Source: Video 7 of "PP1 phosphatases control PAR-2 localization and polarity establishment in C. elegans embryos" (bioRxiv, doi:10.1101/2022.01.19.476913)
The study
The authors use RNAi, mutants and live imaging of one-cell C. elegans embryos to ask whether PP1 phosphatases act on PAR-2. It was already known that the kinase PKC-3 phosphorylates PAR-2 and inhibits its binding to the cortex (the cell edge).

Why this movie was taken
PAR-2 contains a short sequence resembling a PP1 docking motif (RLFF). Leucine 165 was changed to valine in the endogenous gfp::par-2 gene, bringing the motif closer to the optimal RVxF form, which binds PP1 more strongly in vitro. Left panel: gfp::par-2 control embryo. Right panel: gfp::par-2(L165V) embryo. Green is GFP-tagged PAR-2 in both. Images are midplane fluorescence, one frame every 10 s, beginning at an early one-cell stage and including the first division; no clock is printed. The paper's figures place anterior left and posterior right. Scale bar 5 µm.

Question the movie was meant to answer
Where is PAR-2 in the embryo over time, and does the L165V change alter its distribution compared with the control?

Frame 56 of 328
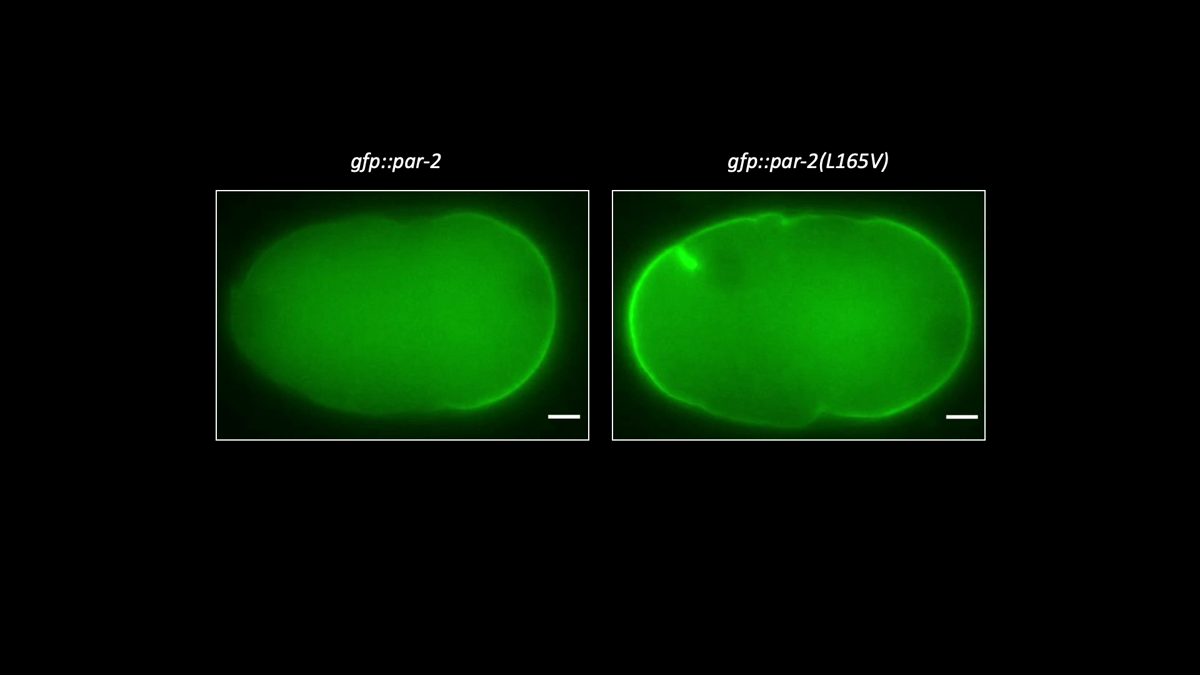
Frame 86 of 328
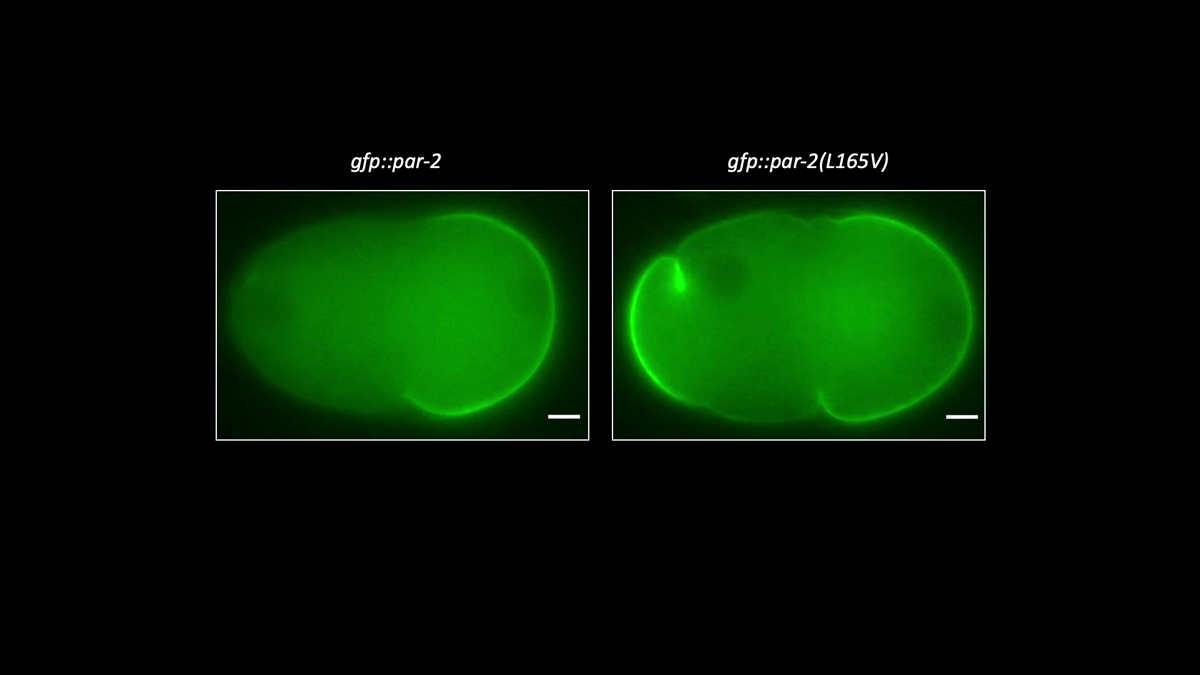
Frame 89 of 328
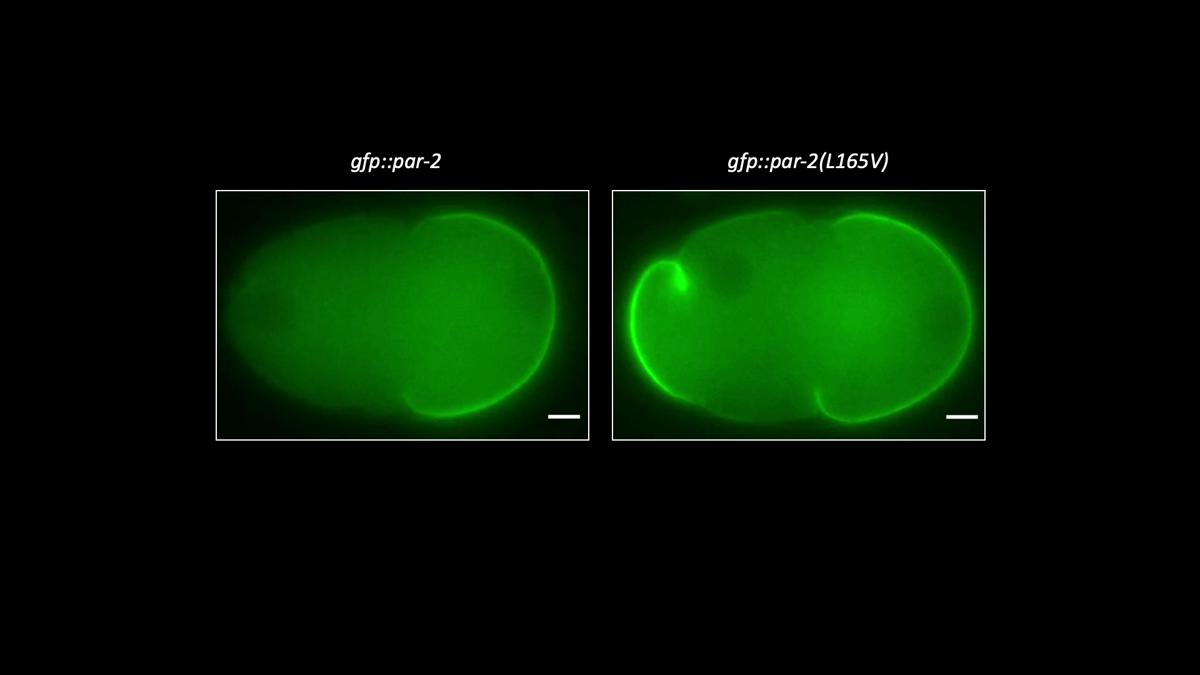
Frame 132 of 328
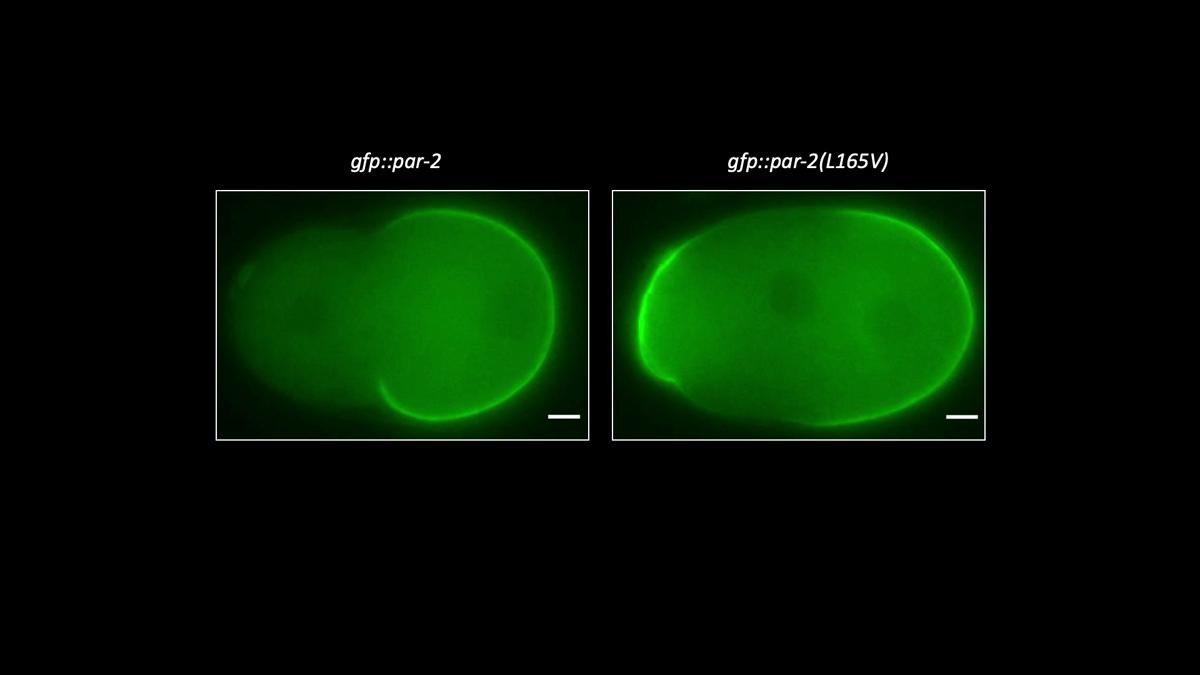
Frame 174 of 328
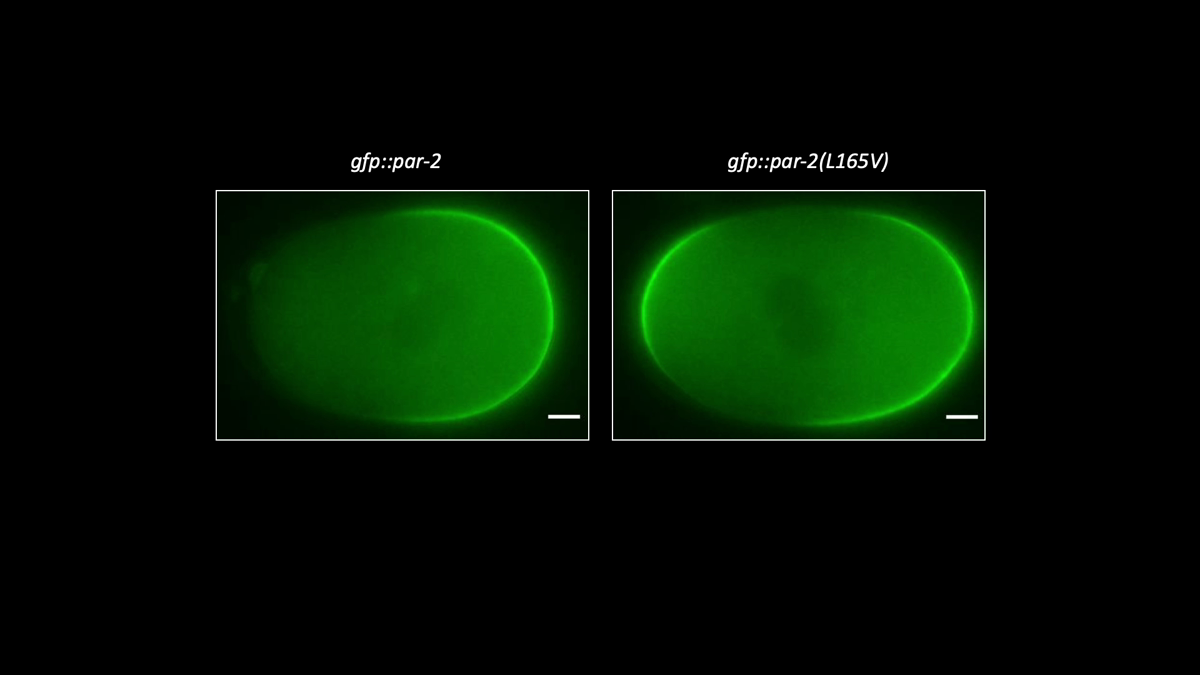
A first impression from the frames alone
L165V PAR-2 is cleared from the middle while both poles keep it, so the mutant shows position-dependent resistance. Seen: the mid-embryo cortex becomes PAR-2-poor while both caps persist, and this three-zone pattern is stable long after folds relax. Inference: stronger PP1 docking shifts a threshold and does not simply make PAR-2 immune to PKC-3. Converging flows may concentrate PKC-3 and its partners centrally, where they win. The same layout is known from other bipolar embryos, so the pattern class is not new, but getting it from one docking-motif residue in PAR-2 itself is informative.

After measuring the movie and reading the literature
Polarity protein leaves mid-embryo, stays at both ends
In one filmed worm embryo whose PAR-2 is predicted to bind its phosphatase more tightly, PAR-2 starts around the cell edge, is lost from the middle and stays at both ends; the source paper already shows and counts this two-domain pattern.

PAR-2 normally marks the posterior edge of the worm zygote because the kinase PKC-3 drives it off the anterior edge and PP1 phosphatases let it back on. The movie asks what happens when the PP1-docking motif of PAR-2 is brought closer to the optimal form. The first reader said that the mutant loses PAR-2 from mid-embryo while both ends keep it, and read this as resistance that depends on position.

Two tests that this reading needs are missing: PKC-3 has not been imaged in L165V embryos in the preprint, and L165V has not been tested with PKC-3 inhibited. The mechanism is therefore inference.

The observation holds in the one L165V embryo filmed. The ratio of cortex to neighbouring cytoplasm at mid-embryo falls from 1.17 (upper) and 0.99 (lower) at frame 1 to 0.87 and 0.92 at frame 174, close to the 0.86 of cortex without PAR-2; the caps are then at 1.58 and 1.48. The control has no anterior domain. The start was not uniform, since the lower side was already weak at frame 1, and loss is under way before frame 86. The gap lasts to division while the anterior cap shrinks.

Other movies bear on the cause. In 3 of 3 pkc-3(ne4246) embryos without GSP-2 depletion, mid-embryo PAR-2 stays above baseline to frame 211, though some readings fall near division. So the gap is not optical, and keeping wild-type PAR-2 off the middle needs PKC-3. With GSP-2 also depleted, the one embryo shown passes through a shallow version of the pattern; its lower side later regains signal. With the reported rescue of L165V by gsp-2(RNAi) (Fig. 5B), this favours a shifted balance over immunity, at about 60%. Converging flow is weakly supported: one posterior fold moves forward, anterior folds do not move consistently.

Position is only part of it. The paper finds the anterior domain in all embryos at pronuclear meeting but in 68%, 32% and 16% of 25 at later stages; this embryo belongs to the persistent minority.

The pattern is in the source paper: text, Video 7 legend and Fig. 5A show two domains with a bare middle, and the authors compare it with PLK-1 and AIR-1 depletion. In air-1(RNAi), PAR-6 and PKC-3 were already shown restricted to the middle (PMC6417861). What is left is the uneven time course of loss in one embryo, and the bin profiles do not show a clean front. A test would film PKC-3 with L165V PAR-2 from before symmetry breaking: PKC-3 rising where PAR-2 falls would support it, and even PKC-3 would count against it. The journal version could not be opened.

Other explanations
1. Converging cortical flows concentrate PKC-3 centrally (first reader): 25% as a needed part. No flow or PKC-3 marker, so untested. For: the lower posterior fold moves forward, x about 235 to 199 between frames 26 and 101. Against: the upper anterior fold stays near x 60-73 from frame 59 to 113; lower anterior kinks are shallow and detected inconsistently. Convergence alone would concentrate PAR-2, so removal is still needed (inference).

2. Curvature or membrane-to-volume ratio favours the poles: 30% as a contributor. For: PAR-2 favours curved regions in air-1(RNAi) (PMC6417861); L165V is already anterior-biased at frame 1. Against: Video 1 pkc-3(ne4246) ctrl(RNAi) is even at frame 1 (1.13-1.15 at all four positions), so curvature alone does not empty the middle.

3. A maternal or meiotic anterior cue seeds the anterior cap: 35% as a contributor. For: the anterior is brightest at frame 1; transient or maternal-pole PAR-2 domains in PMC6584329. Against: meiosis is not in the movie, so untested.

4. A time-dependent rise in antagonism rather than a spatial threshold: 35% as a contributor. For: the stage percentages in Fig. 5A. Against: both caps persist in this embryo after the middle is bare.

5. Optical or display artefact: under 3%, from the pkc-3(ne4246) and control comparisons.

The percentages are for contributors and are not exclusive.

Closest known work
Nearest: source preprint 10.1101/2022.01.19.476913 (opened). Same allele, same two-domain pattern, frequencies by stage, gsp-2 rescue. Left as new: only the time course of mid-cortex loss, in one embryo.

PMC6417861, eLife 2019 (passages read): air-1(RNAi) gives two PAR-2 domains in about 76%; PAR-6 and PKC-3 restricted to the middle in about 80%; heat maps around the cortex; curvature effect; flow and mutual-inhibition model. Same layout; differs in that AIR-1 is lost and PAR-2 is wild type.

PMC12714725, EMBO Rep 2025 (passages read): same allele; anterior PAR-2 in 100% of ctrl(RNAi) and 45.5% of sds-22(RNAi); middle not analysed in the passages read.

PMC6584329, Curr Biol 2019 (passages read): air-1 or plk-1 loss gives maternal, bipolar or paternal domains; PAR-2 not mutated.

PMC11294563, EMBO J 2024 (passages read): PAR-2(GCN4) dimers are less sensitive to aPKC and leave residual anterior PAR-2; a change in PAR-2 itself with partial resistance, without a two-cap pattern in the passages read.

PMC6985163, Nat Commun 2020 (passages read): model in which dephosphorylation and geometry set domain position; no L165V case in the passages read.

PMC11670235 (searched within): only the reference list matched.

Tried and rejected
The first two tracing runs had wrong panel bounds or a mask that failed at bright caps; discarded except for the acquisition count in a check. Geometry artefact: rejected from pkc-3(ne4246). Bleaching: handled by the ratio. A clean front spreading forward on the upper side: narrowed, since the bin profiles show a weak zone from frame 16 and a joint fall later. Two-sided convergence: clear posterior fold shift, no consistent anterior movement (the repeated x 326 'fold' is the masked scale bar). L165V in other movies: none. Journal version: not available.

